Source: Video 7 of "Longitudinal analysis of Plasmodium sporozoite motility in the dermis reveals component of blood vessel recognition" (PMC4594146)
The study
The authors inject Plasmodium berghei sporozoites, the malaria stage transmitted by mosquitoes, into the ear skin of anaesthetised mice and film them by spinning-disk intravital microscopy, to study how they move and how they interact with vessels. Wild-type control and mutant parasites are compared.

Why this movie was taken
It is an example for the scoring of vessel entry, using wild-type control sporozoites. Sporozoites express mCherry (shown green); blood vessel endothelium is labelled by intravenous anti-CD31 antibody (far red, shown magenta). Lymphatic vessels are not labelled. Printed squares (blood vessel invasion) and circles (sporozoites in lymphatic system) are the authors' annotations, not signal. Single panel; each frame is a projection of 3-5 slices spanning 30-50 µm. Filming starts 10 min after injection; the paper's recordings last 4 min at roughly one stack per second (217 frames here). No clock or scale bar; the stated field is about 500 × 500 µm, so roughly 1 µm per pixel if uncropped.

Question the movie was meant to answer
How do individual sporozoites move in the skin and relative to the labelled vessels, and does the movement of the marked ones change?

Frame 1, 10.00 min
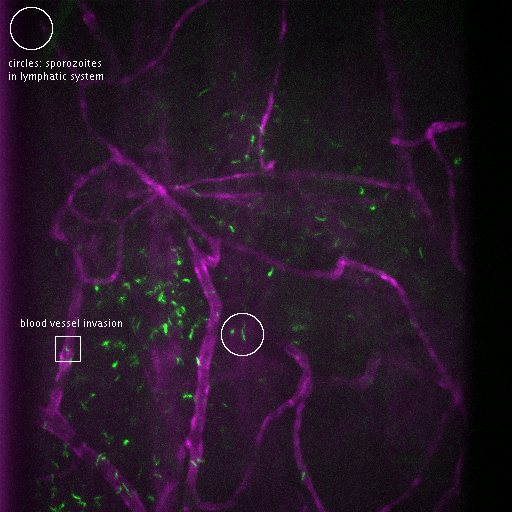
The system is mouse ear dermis ten minutes after *Plasmodium berghei* sporozoites were injected in place of a mosquito bite. Each sporozoite is a slender, crescent-shaped cell that, from other work, glides at roughly 1-3 µm per second without changing shape much (PMC8033530): an actin-myosin motor beneath its plasma membrane pulls surface adhesins such as TRAP rearward against the surroundings. To infect the liver, it must find a blood vessel, cross the endothelium and be carried off by flow. Parasites that enter lymphatics instead drain mostly to the lymph node, where they generally fail to infect the liver.

The mCherry parasites are still mainly in the tissue, most densely between two long CD31-labelled vessels, probably near the injection site, with others scattered more widely. Many appear as short curved rods, while dots may be parasites seen end-on. Several overlie endothelium, including one in the authors' invasion square, but a projection through 30-50 µm cannot separate contact, entry and mere overlap. The CD31 picture is a still map laid under the moving parasites, so it cannot report movement of the vessels or tissue. The circled elongated parasite lies off any labelled vessel, beside a second, dot-like one; its lymphatic location is the authors' call, since lymphatics are unlabelled. Movement will be the test: self-propelled, winding paths suggest gliding, whereas abrupt displacement or disappearance along a vessel suggests capture by blood flow, and passive drift suggests lymph.

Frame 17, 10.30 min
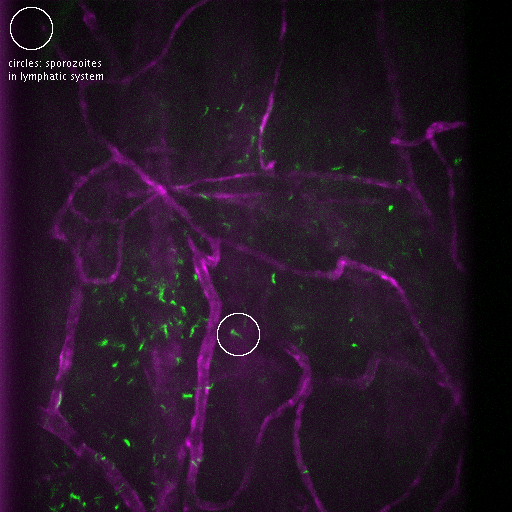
The sporozoites are mostly gliding under their own power, while the one marked as entering blood is abruptly lost. That parasite stayed within a few micrometres on the endothelium, bending and straightening, until about 10.24 min. About a second later its signal lies some 10 µm further along the vessel axis, with a faint trace beyond, and then it is gone. Sudden acceleration followed by disappearance is the usual criterion for entry into blood (PMC8033530), so capture by flow is likely, although the crossing itself is not seen. The elongated parasite now further along the same vessel is more likely a neighbour that had been winding across and beside it, because it gets there in steps of about a body length or less.

Beside the other large vessel, a sporozoite appears to cross from one side to the other and turn along the far edge at about gliding speed. It probably passed over or under the wall, showing why overlap alone is not entry. Below it, another parasite keeps reorienting almost in place, consistent with tight circular gliding, while much of the dense cluster changes position little.

The circle holds two parasites. The dot does not move; the elongated one swings its axis round and creeps up to it by a few micrometres, so rapid lymph transport is not evident yet.

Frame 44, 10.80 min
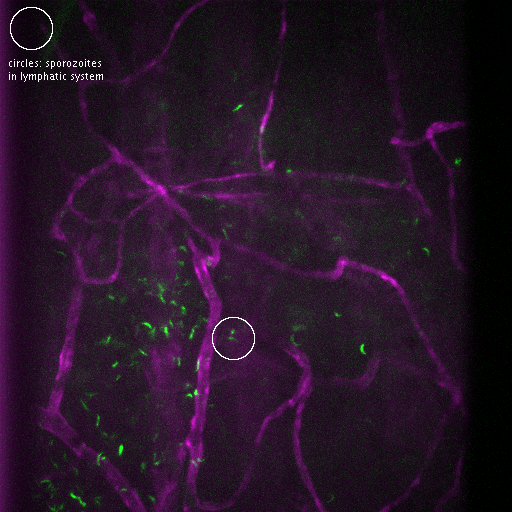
The sporozoites keep gliding in the dermis, and some now follow the endothelium without a clear entry. One parasite crosses the large central vessel from its far edge in about seven seconds, lines up with the near wall and advances along it at roughly 1-2 µm/s, slowing as it goes. That is gliding speed, not blood flow, so it is probably on the outside of the wall. A neighbour pivots at the same edge, and another parasite close by barely moves. In other work, sporozoites slow and circle around vessels like this before some of them enter (PMC4594263).

Away from this vessel, a bright crescent repeatedly reorients within about a body length, consistent with tight circling. Several parasites around the upper vessels fade from view, more likely by moving or turning out of the imaged depth than by entering blood.

The circled pair does not travel together. The dot-like parasite stays fixed, while the other slides past it by about 7 µm in 30 s, with its long axis turned across its path. That slow sideways creep is unlike gliding and fits passive carriage in sluggish lymph past a parasite that is stuck or outside the lymphatic, though weak motility could contribute.

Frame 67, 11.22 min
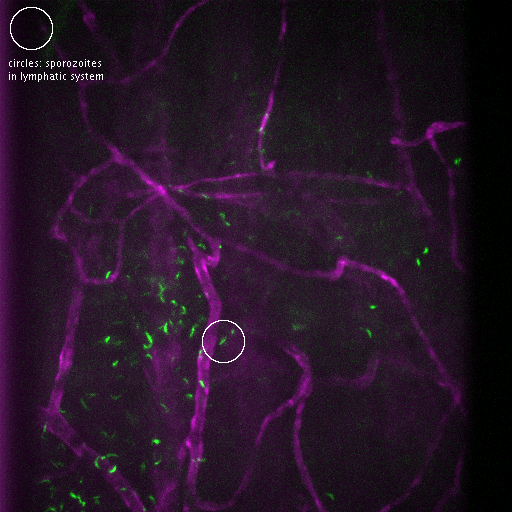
The sporozoites continue to explore the dermis by gliding, and several meet vessels with different outcomes. One parasite passes a capillary of the upper loop at about 1-2 µm/s without stopping, so it probably slid over or under the vessel. Another glides up to a capillary in the upper dermis, then stays alongside its wall, where its signal dims by the end. On the large central vessel, a parasite at the near edge now lies obliquely across the endothelium after a slow advance. Two others curl on the lower vessel, as expected of circling on its curved surface. These contacts could precede entry, but no parasite is abruptly swept along a vessel.

The circled pair separates: the dot still stays put while the other lengthens in view and moves roughly 10 µm toward the vessel, mostly in the last ten seconds. The mover may be gliding inside the lymphatic, or lymph may be carrying it while its neighbour is held at the wall or lies outside that vessel.

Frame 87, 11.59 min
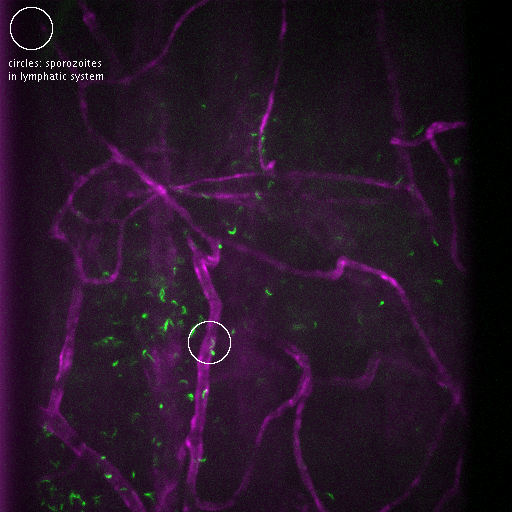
The circled sporozoite keeps moving while its former partner stays in place, so one uniform lymph current carrying both looks even less likely. Over about 22 s it travels steadily some 10 µm to the edge of the central blood vessel, shortening and dimming. This is slower than typical gliding, so hindered motility inside the lymphatic is possible, as is slow carriage past a neighbour held at the wall. Its overlap with endothelium is not evidence of blood entry; the lymphatic may simply pass above or below.

A second sporozoite joins it there, having crept from the opposite edge, lying transversely across the endothelium midway. It probably curves over the outer wall, since blood flow should sweep a parasite lengthwise. Further along this vessel, another advances about a body length while changing its tilt, as expected if it winds around the wall. A parasite on the upper capillary likewise reorients within roughly one body length, while others glide freely through the dermis. None is visibly carried off by blood.

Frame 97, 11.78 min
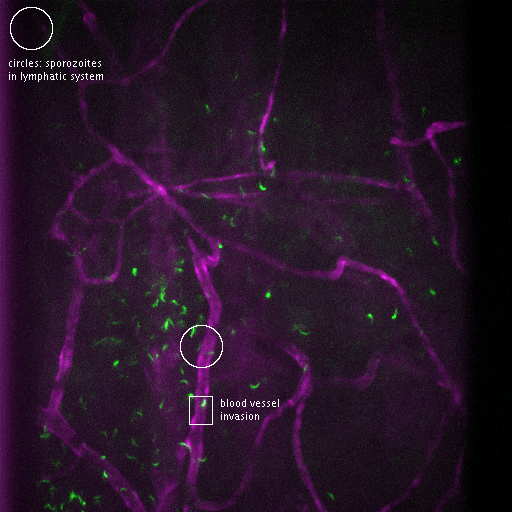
The sporozoite that was winding along the large central vessel is now the one the authors score as invading blood. For most of this 11 seconds it lies stretched along the vessel axis and barely creeps. In the last two seconds or so it slips roughly half a body length further along and looks shorter and brighter. That step is only slightly faster than gliding, so flow has not yet carried it off. It may be squeezing through the endothelium or have just reached the lumen, but the projection cannot show the crossing itself; sudden loss along the vessel would support entry.

The circled lymphatic parasite passes right across this same vessel. It lies lengthwise over the endothelium, moves across it at a little over 1 µm/s with its long axis turned across its path, fades midway, and reappears faintly at the opposite edge. Blood flow does not catch it, so it evidently passed above or below the vessel, and travel broadside to its axis suits carriage in an unlabelled lymphatic better than gliding. The parasite beside it stays at the first edge and dims.

In the avascular dermis to one side, one parasite makes a sharp turn and glides off while another circles nearby, so vigorous motility persists away from vessels.

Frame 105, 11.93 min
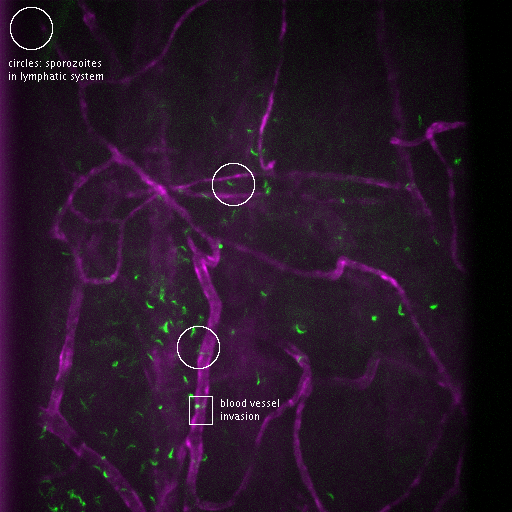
The parasite scored as invading is still held at the endothelium nine seconds on, while others touch vessels and leave. In the square, it swings within about two seconds from lying along the large vessel to lying across it, thins, and then shortens to a dot-like profile a few micrometres toward the near wall. It has probably curled over the wall and tipped towards end-on, as a sporozoite threading through might, but turning in place outside the wall would look similar. It has not yet been swept away.

Lower on this vessel, a sporozoite that lay over the endothelium glides back into the dermis around a side branch at about 1-2 µm/s. To the other side, another meets a thin capillary, curves across it and loops back, and two nearby also circle tightly. Contact alone therefore does not commit a parasite to entry.

The authors now circle a second lymphatic sporozoite between two upper capillaries. Its faint signal advances steadily at about gliding speed, so it may be gliding or carried by slow lymph. The earlier circled parasite barely moves, making one strong current through both sites unlikely.

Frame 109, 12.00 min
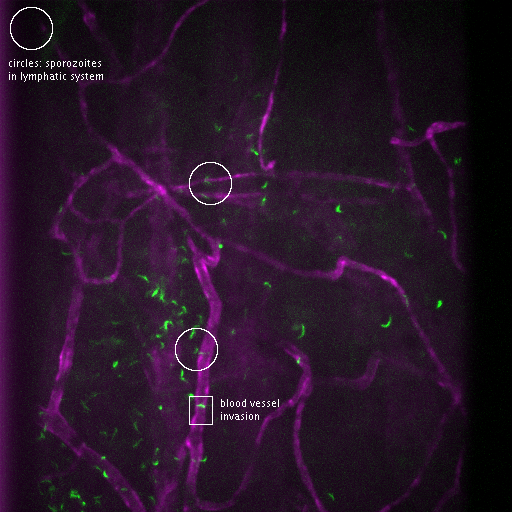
The parasite scored as invading has not tipped into the vessel. It is a dot at the start, but within about a second lies transversely over the endothelium as a full-length rod, and it stays there for the remaining three seconds. My end-on, threading-through reading is therefore weakened. It may be curled over the outer wall or held partly in it, but blood flow has not caught it.

The newly circled lymphatic sporozoite travels roughly two body lengths in four seconds, about 5 µm/s if the field is uncropped, so the earlier "gliding speed" now looks too low. It speeds up, then slows, and ends with its long axis turned away from its path as it drifts on. That favours passive carriage by lymph, perhaps with some motility. The lower circled parasite shifts only a few micrometres, so lymph transport would have to be local.

In the open dermis, crescents still reorient and glide.

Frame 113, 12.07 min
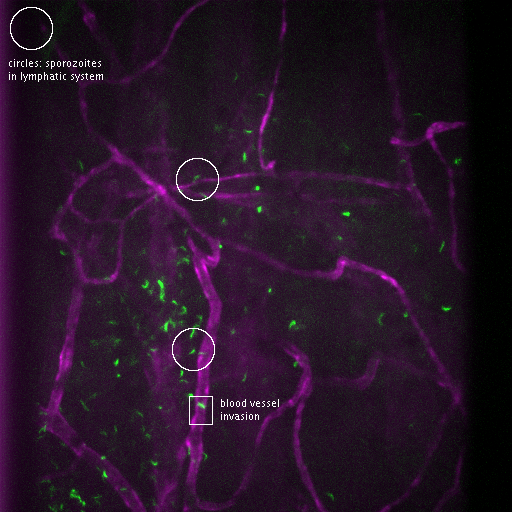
The parasite scored as invading is still held at the large vessel four seconds on. It stays as a rod lying across the endothelium and tilts only slightly, so it has neither progressed visibly through the wall nor been caught by flow.

The upper circled sporozoite advances about 10 µm, roughly half its previous speed. Another parasite in the same circle, over the lower capillary, stays put. Slow or pulsing lymph could explain the change, but so could motility inside the vessel; the stationary neighbour may be stuck or simply outside the lymphatic. The lower circled parasite creeps about 5 µm away from the blood vessel, while the parasite lying across the endothelium beside it does not follow. Overlap with the blood vessel was therefore transient, as expected if it had never entered.

Near the upper capillaries, one sporozoite turns through a tight arc, and two others shorten to compact profiles as one keeps advancing, consistent with curved gliding into depth.

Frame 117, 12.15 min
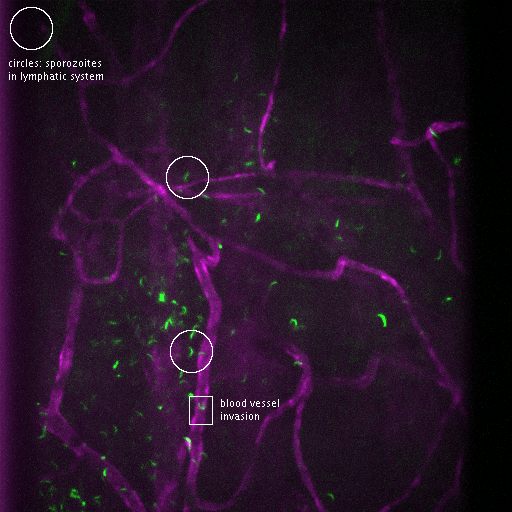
The sporozoite scored as invading turns round on the endothelium without leaving its site. It tilts as a rod for the first second or so, contracts to a compact profile a few micrometres away, and then opens into a small U at about half its earlier brightness. It stays visible throughout, so it is probably curling over or through the curved wall rather than dropping out of the imaged depth. No run along the vessel is seen, so capture by flow remains unproven. A parasite brightening at the wall lower down is a different cell, because both are visible at once.

The upper circled sporozoite again advances about 10 µm, at roughly 2 µm/s, rotating as it goes. That speed fits either gliding or slow lymph. The lower one curls into a crescent nearly in place, showing that it is probably active even without transport.

In the dermis, several compact profiles open into crescents and move off, consistent with gliding through depth.

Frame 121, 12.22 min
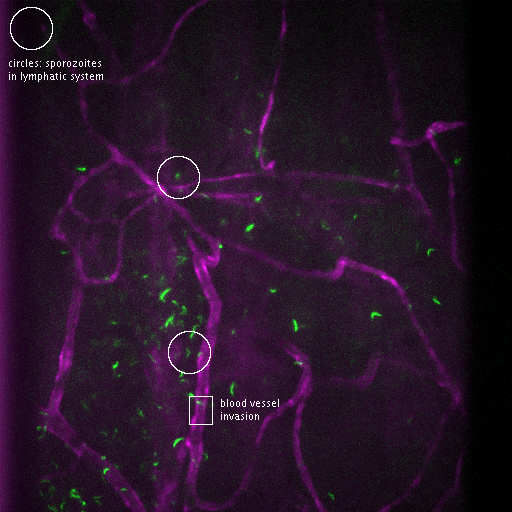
The parasite scored as invading keeps turning at the wall of the large vessel. Its curled profile opens within about a second, swings some 5 µm to the near side, shrinks to a dot, and then lies as a short, dimmer rod across the endothelium. Repeated turning within one body length suggests circling on the wall or being held partly through it. Blood flow still has not caught it.

Lower on this vessel, the sporozoite that had brightened at the wall arcs off into the dermis around a side branch at roughly 2-3 µm/s, leaving by gliding. At the far upper capillary, another is lost within about a second. It may have been swept off by blood or left the imaged depth, since no displacement is seen.

The upper circled parasite moves about 10 µm, mostly early, then slows and compacts. Uneven lymph or intermittent motility would both fit. The lower one creeps slightly and dims, probably by tilting.

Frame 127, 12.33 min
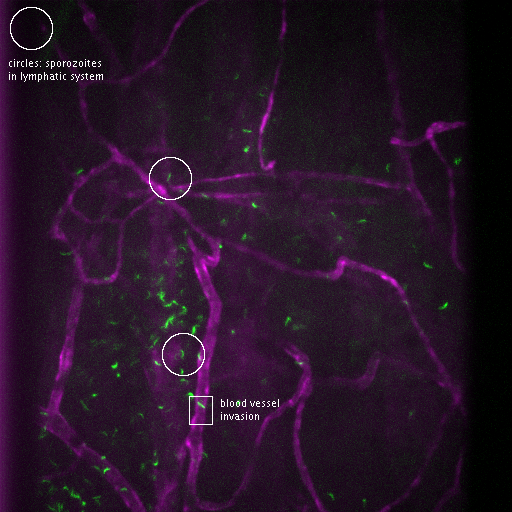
The parasite scored as invading is still held at the large vessel some seven seconds on. Its short rod brightens, lengthens and tilts obliquely across the endothelium within a few micrometres of its old site. This suggests pivoting at or partly within the wall; it shows no run along the vessel as blood flow would produce. The sporozoite that had arced off lower down does not stay away: it curves around the side branch, heads back to the vessel and is lost from view there, so it is circling the vessel rather than abandoning it.

Both circled lymphatic sporozoites move the same way, away from the large vessel's side. The upper advances about 9 µm and slows after the first few seconds; the lower moves about 6 µm, mostly late. Each ends lying roughly across its path, whereas gliding drives a sporozoite along its long axis. Sideward drift at low speed is also what later work used to score lymphatic entry (PMC8033530). This favours slow lymph carriage again, though their unequal timing leaves room for motility or local flow.

In open dermis, a crescent reorients within about a body length, consistent with circling through depth. Another fades within a couple of seconds far from labelled vessels, confirming that sudden loss alone does not show blood entry.

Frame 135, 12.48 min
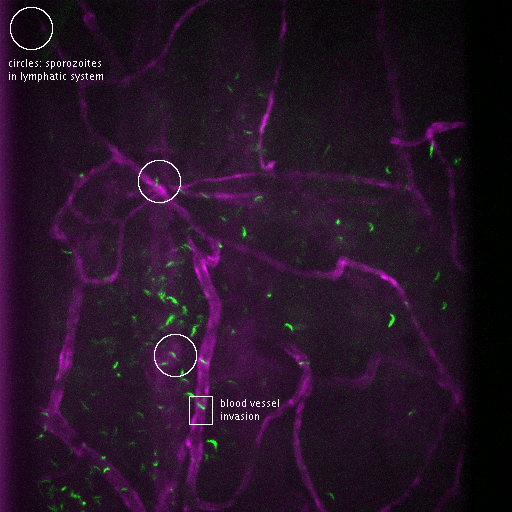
Both circled lymphatic sporozoites are again displaced in the same direction, away from the large vessel's side, while the parasite scored as invading stays put. Over about nine seconds the upper one moves some 12 µm, fairly steadily before slowing, with its long axis mostly across its path. Sideways travel is hard to explain by gliding, so slow lymph carriage gains support. The lower one moves about 8 µm, much of it late, while curling and turning, so its own motility probably contributes.

The boxed parasite remains an oblique rod on the endothelium, with neither visible progress through the wall nor capture by flow. Further up this vessel, a lingering neighbour swings from along the wall to across it, probably pivoting on the outer surface. Lower down, a bright rod briefly lies across the vessel, then a crescent appears in the dermis just beyond. If it is one cell, it crossed over or under without entering.

Elsewhere, one dermal crescent circles within a body length.

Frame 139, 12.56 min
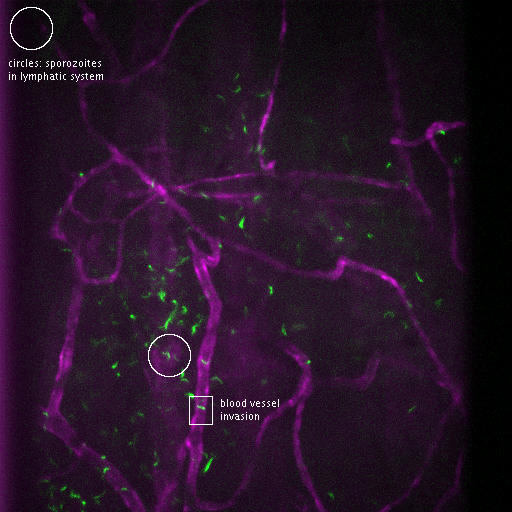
The lower circled lymphatic sporozoite keeps moving away from the large vessel, about 6 µm in five seconds, while curling and uncurling. It is probably both active and carried by slow lymph. The upper one covers only some 4 µm, still mostly sideways to its long axis. The authors drop its circle, but the parasite has not left: after brightening and then dimming it remains clearly visible at the capillary's edge. It is now moving below 1 µm/s, so whatever carried it has nearly stopped, or it has become held.

The parasite scored as invading stays at its site and only swings closer to straight across the endothelium. Flow has still not caught it.

On the smaller vessel nearby, a sporozoite lying across the wall shifts about a half body length to the far edge and shortens to a dot. It is probably curving over the outer surface into depth, since flow would move it lengthwise. Just off that vessel's end, another opens into a crescent, hooks and dims within a body length, consistent with tight circling in the dermis.

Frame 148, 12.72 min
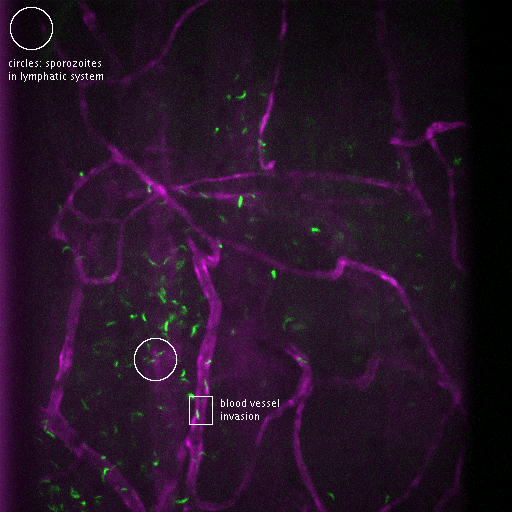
The sporozoite scored as invading has turned from across the large vessel to along it. It shrinks to a dot within about two seconds, remains compact for several seconds, then lengthens along the vessel axis a few micrometres further on. It may now be aligning inside the lumen or following the wall from outside; its small displacement still argues against capture by blood flow.

Just beside it, a sporozoite reaches the endothelium from the dermis, pauses as a compact bright cell at the edge, then slips over the vessel and also aligns lengthwise. Axial alignment alone therefore cannot establish entry. Near this vessel's lower end, a bright parasite appears to cross to the other side, so it probably glided over or under.

The authors' lymphatic circle moves about 14 µm further from the large vessel, again fitting slow lymph carriage. However, several curling profiles overlap inside it, so individual identity and any contribution from motility are uncertain.

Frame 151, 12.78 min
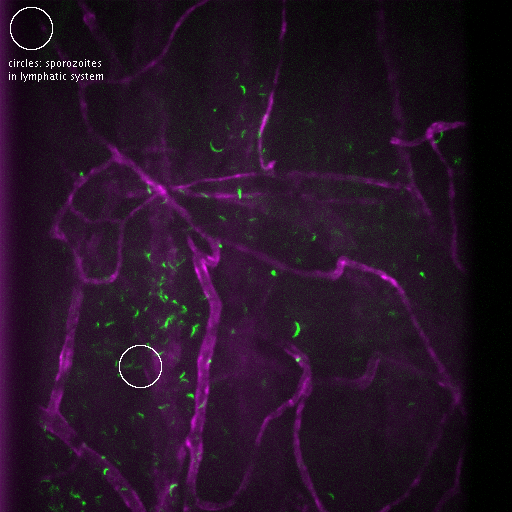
The parasite scored as invading suddenly accelerates along the large vessel, the best support for blood entry so far. After about a minute at one site, it is displaced some 12 µm lengthwise within about a second and is stretched along the axis as it goes. That is roughly 10 µm/s, well above the 2-4 µm/s of freely gliding parasites here. A dim rod then appears about 12 µm further along the same vessel, where none lay before, and stays there for the rest of the interval. If it is the same cell, it has slowed again, perhaps inside the lumen and snagged on the wall. The authors then remove the square, but the crossing and a long run in the lumen are not seen.

The oblique rod now at the old site is the neighbour: it and the boxed cell are visible together during the jump, and it advances along the vessel into that place.

The circled lymphatic sporozoite separates from a bright neighbour that stays behind, helping resolve the earlier overlap. It travels roughly 15-20 µm in four seconds, dim and now roughly in line with its path. That is faster than usual gliding, so lymph carriage remains likely, with the neighbour held or outside the lymphatic.

In the dermis beyond, a crescent brightens and pivots within a body length, as it has during circling nearby.

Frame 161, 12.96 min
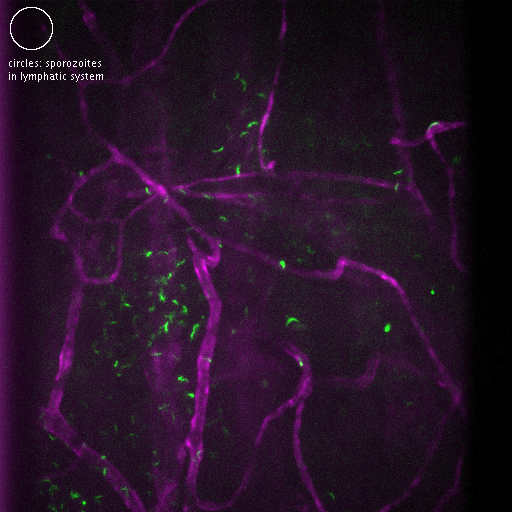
A parasite in the large vessel is now caught by flow, the clearest such event in the film. The dim rod left about 25 µm beyond the last held position of the boxed cell lingers for some ten seconds. At about 12.94 min, within a single frame, it is replaced by two or three faint copies strung some 50 µm along the same vessel, and in the next frame all are gone. Successive slices probably caught one cell moving at 40 µm/s or more, far above gliding; in another of the authors' entry movies a held parasite is lost in just such a chain. If the rod was the boxed cell, it paused in the vessel before release, but it could be a second entrant.

The oblique rod beside the former box leaves the vessel on the other side as a crescent and stays in the dermis there, so the neighbour's contact was reversible.

In the dermis near a vessel's bent end, one crescent completes turns in about seven seconds around a circle only about a body length wide. It dims at the same part of successive turns, probably because its path tilts through depth. Near the upper capillaries, a sporozoite glides lengthwise at about 2 µm/s and crosses an endothelial tube to its far side, probably passing over or under it.

The lymphatic circle is removed when its faint parasite becomes indistinguishable from another faint rod. The neighbour stays put.

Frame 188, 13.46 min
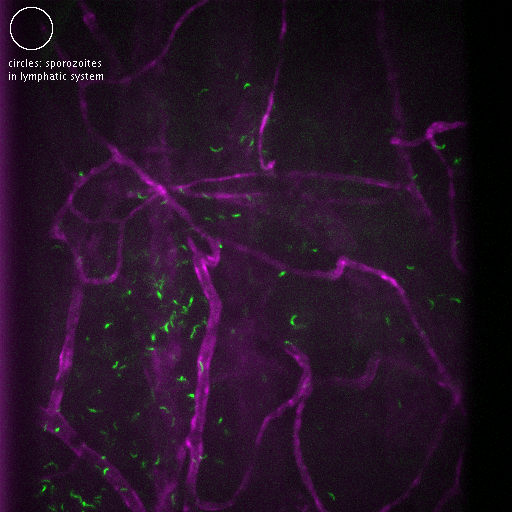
The sporozoites are still gliding and sampling vessels. None is visibly carried off by blood, and the authors mark no new vessel entries. Beside the upper horizontal capillary, one parasite leaves the wall and glides into the dermis at roughly 2 µm/s for about ten seconds, then slows. Contact there was again reversible.

On the thin capillary crossing the centre, another parasite stays put for the whole 30 seconds, alternately bright and dim, while its axis swings from compact to crosswise to oblique. It probably winds around the outside of the tube, passing in and out of the best-imaged depth. A parasite on the large vessel likewise turns from lying across the endothelium to along it with little net advance, so it is pivoting at the wall rather than riding flow.

In the dermis between vessels, the circling crescent still reverses orientation within about five seconds, at one point shrinking to a dot and pausing. Apart from brief dimming, a circling parasite has occupied this neighbourhood since about 11.9 min, roughly a minute and a half, so vigorous gliding need not carry a sporozoite any closer to blood.

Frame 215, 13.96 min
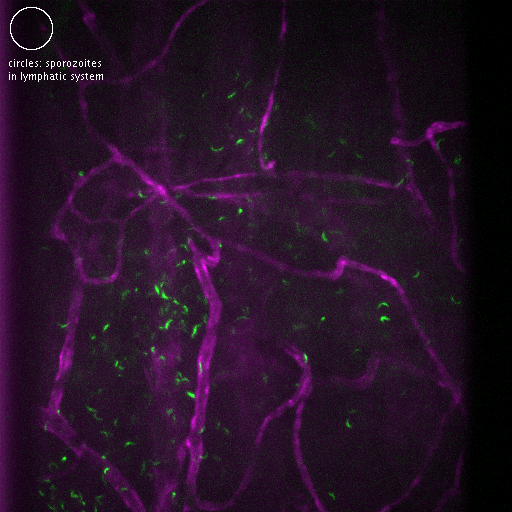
The sporozoites still glide and circle, but one circling parasite now travels. The crescent that had looped in the dermis near the bent capillary swings out along one wider arc over about six seconds and resumes turning with its path shifted about two body lengths. My earlier picture of a parasite confined to one loop is too strict: slightly unclosed circles could let it explore new tissue. Farther across the avascular dermis, two crescents also turn close together.

At the bent capillary's tip, a sporozoite already on the endothelium crosses from one flank of the tube to the other, swinging between lengthwise and crosswise while it advances about a body length or two in some 15 seconds. It then lingers and finally brightens, aligned with the tube. It is probably winding around the wall, because flow would have carried it on.

The parasite on the large vessel stays lengthwise in place for the whole 30 seconds, so it is held at the wall or stuck. The one on the thin central capillary fades near its site by the end. With no run along the tube visible, tilting or gliding out of depth is as likely as entry.

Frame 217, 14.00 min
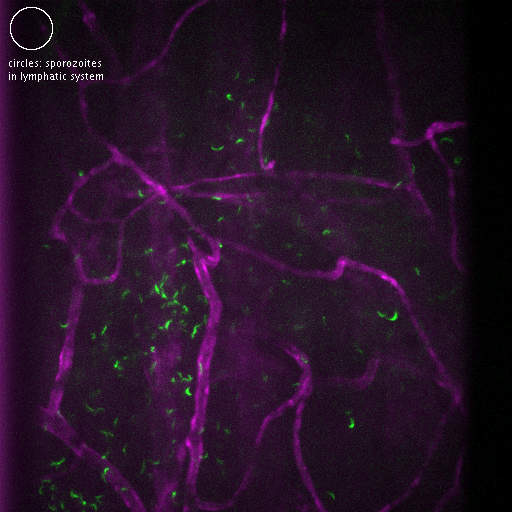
The sporozoites end the recording still circling and testing vessel walls, with no visible transport by blood in these last seconds. In the avascular dermis, one crescent swings its convex side from one flank to the other in about two seconds while moving only a few micrometres, as expected of tight circular gliding.

At the bent capillary's tip, the parasite aligned with the tube dims almost in place. It may be tilting, rounding the wall or starting to enter, but it makes no run along the lumen. The lengthwise parasite on the large vessel remains held, while a neighbour just outside its wall turns compact without crossing.

The bright crescent pair and a nearby dot fade together for one frame before the crescents return, facing differently, while parasites across the other half of the tissue do not fade. A local shift in sampled depth explains this shared loss better than three coordinated dives, so some earlier brief disappearances may not have been active gliding through depth. Across the film, motility and vessel contact were common, whereas blood entry showed only as rare, abrupt displacements along a vessel followed by loss.

